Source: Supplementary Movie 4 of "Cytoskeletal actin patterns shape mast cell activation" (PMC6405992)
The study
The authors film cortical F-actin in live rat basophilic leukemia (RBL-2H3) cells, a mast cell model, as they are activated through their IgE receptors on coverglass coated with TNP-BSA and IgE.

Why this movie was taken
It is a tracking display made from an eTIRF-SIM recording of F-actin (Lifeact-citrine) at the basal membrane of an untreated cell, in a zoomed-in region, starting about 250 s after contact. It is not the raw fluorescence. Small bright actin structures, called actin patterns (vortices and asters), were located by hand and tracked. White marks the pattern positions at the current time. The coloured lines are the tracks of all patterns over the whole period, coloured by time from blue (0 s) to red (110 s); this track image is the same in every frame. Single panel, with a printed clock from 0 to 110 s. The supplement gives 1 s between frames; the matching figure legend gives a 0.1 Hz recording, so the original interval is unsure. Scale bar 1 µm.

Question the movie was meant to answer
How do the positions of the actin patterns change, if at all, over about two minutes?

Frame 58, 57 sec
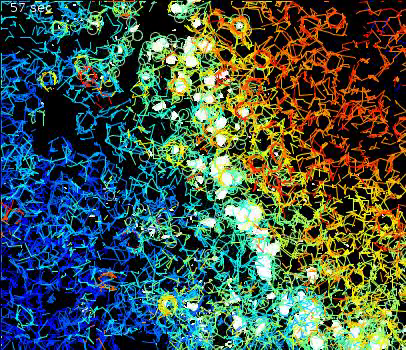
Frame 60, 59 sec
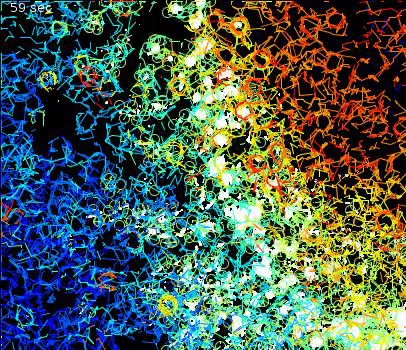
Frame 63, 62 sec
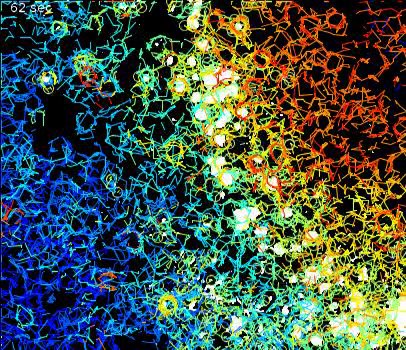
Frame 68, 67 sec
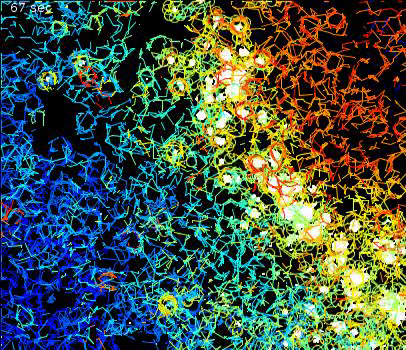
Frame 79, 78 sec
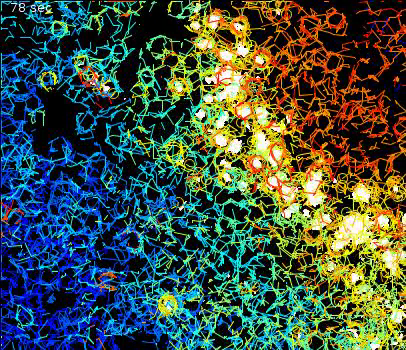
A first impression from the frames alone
The pattern-forming front swings around a slow upper end, as a turning or rotating wave would. Seen: from 57 to 88 s the upper group gains only about 1-2 µm. Over the same period the lower end of the band reaches the far lower edge and then climbs the far side. By 95-110 s most of the lower flank is empty and patterns are concentrated in the far upper corner. The far corner also held patterns at 0 s, lost them by 3 s and regained them from 89-90 s. The notes describe a front crossing from edge to corner. A swing about a slow end, with return to the same corner, also fits part of a rotating wave with a circuit time near 90 s by the clock. Known: excitable cortical actin in other cells can form rotating waves. Inference: no full turn is seen, and uneven front speed or the shape of the cell edge could give the same swing.

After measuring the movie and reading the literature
Actin front bends inward; no rotation shown
In one activated mast cell, the line of bright actin spots bends because its upper part slows while its lower flank moves faster, which fits a shrinking actin ring closing a hole better than a wave turning around a fixed point.

What is missing comes first. The test that would settle a rotating wave, phase maps over several cycles in raw whole-cell images of this cell, could not be run. Movie 4 is a hand-located tracking display of one front in one cell; its raw images were seen only as panels of Fig. 2g.

When a mast cell settles on antigen its cortical actin opens into a hole and later refills from the rim, with vortices and asters at the refilling edge. The first reader saw the pattern line swing about a slow upper end.

The uneven advance is real. From 57 to 88 s the upper half gains about 2.4 µm and stalls for ten frames; local speed is about half that of the lower flank. The lower field empties and the far corner fills from 89 s.

A turn about a pivot is not supported. The band axis changes by 15 degrees and partly returns. The lower flank turns upward late, but the upper part had earlier turned the other way: the front bends. For 57-88 s, a circle shrinking to a point beyond the upper right explains 89% of the variance in arrival time, a free-pivot fan 74%, a plane 72%, and a pivot near the upper group 50%; a synthetic rotating arm is recognised by the same test at 96%. Against this, the models nearly tie over longer ranges, the radial model scores 86% on the synthetic arm with the wrong centre and sign, and a drifting spiral tip was not tested.

The corner does not show a return. Its first marks leave by the right edge within three frames, where the raw panel has haze and no bright patterns. The late filling takes about three frames, partly left to right, with the rightmost strip ahead of its neighbour. Arrival of the opposite wall, or late detection of faint vortices, is inference.

Rotation was seen in 0 of 3 movies with a ring, all closing inward, read mainly by eye. In one of them a cluster drifts along the rim, so motion is not purely radial. 

The paper already reports closure led by the patterns and off-centre closing sites; the bend shows in Fig. 2g-h without comment. Other RBL-2H3 work has repeated, or much faster, cortical waves. The paper's two closure speeds differ tenfold, so a circuit time of 90 s has no firm meaning.

Verdict: slow upper end and bending confirmed in one cell; rotation not supported; off-centre ring closure likely; the cause of the stall untested.

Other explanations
(a) Rotating or spiral wave about the upper group: about 4%. For: slow upper end, fast lower end, corner marked at both ends. Against: fixed-pivot R2 0.50; opposite turning of upper and lower parts; no rotation in 0 of 3 ring movies. Not excluded: a drifting tip outside the field. 
(b) Nearly plane front with a speed difference, no radial geometry: about 13%. For: near-tie of fits over longer ranges. Against: 0.72 against 0.89 at 57-88 s. 
(c) Local pinning of the upper group by adhesion or by a dark gap: may act together with closure; untested. 
(d) Display or tracking artefact as the main cause: about 3%. Bursts of new marks occur near 40, 58 and 90 s (new-white fraction 0.70, 0.63, 0.54 against about 0.3), so the sudden corner filling may be partly faint vortices being picked up. The band advance itself is in the raw panels. 
(e) The 0-s corner group as the trailing part of the opening wave or haze of the opposite wall: cannot tell.

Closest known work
Nearest, opened: PMC6405992 (source). Same: hole closure led by actin patterns, off-centre closing. Left as new: only the unremarked local bend and uneven speed in one cell, which ring closure would give. 
PMC11378572 (passages opened): repeated cortical Cdc42, formin and Arp2/3 waves in the same RBL-2H3 line, 39-68 s periods after cytochalasin release. Differs: repeated oscillation, not a single closure. 
PMC5762918 (passages opened): RBL-2H3 travelling waves at about 1 µm/s, faster than this front. 
Abstract only: PMC4289068 (spiral patterns in circular dorsal ruffles of fibroblasts), PMC5316839 (vortices to asters in HeLa), PMC4448150 (actin depletion at the T-cell synapse).

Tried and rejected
Peak-time maps of the whole-cell movies were patchy and not used. Automatic hole outlines work for MOESM6 frames 30-220 (hole fraction 0.48, rising to 0.66, then 0.20; the three brightest of six sectors stay at 300, 0 and 60 deg at most of these frames) but fail later and in MOESM10 at frame 4 and late frames. In MOESM10 the brightest sector moves from 0 or 300 to 240 deg as the hole centre shifts, and by eye one cluster beside a dark spot shifts sideways along the lower rim in frames 1-20: this goes against a purely radial motion, was not tracked, and is not a turn of the ring. The MOESM10 frame interval is unsure, so its 'no return' covers an unknown time. A 10-frame interpolation period was not clear (autocorrelation 0.15 at lag 10). The file labelled Movie S3 does not show this field.

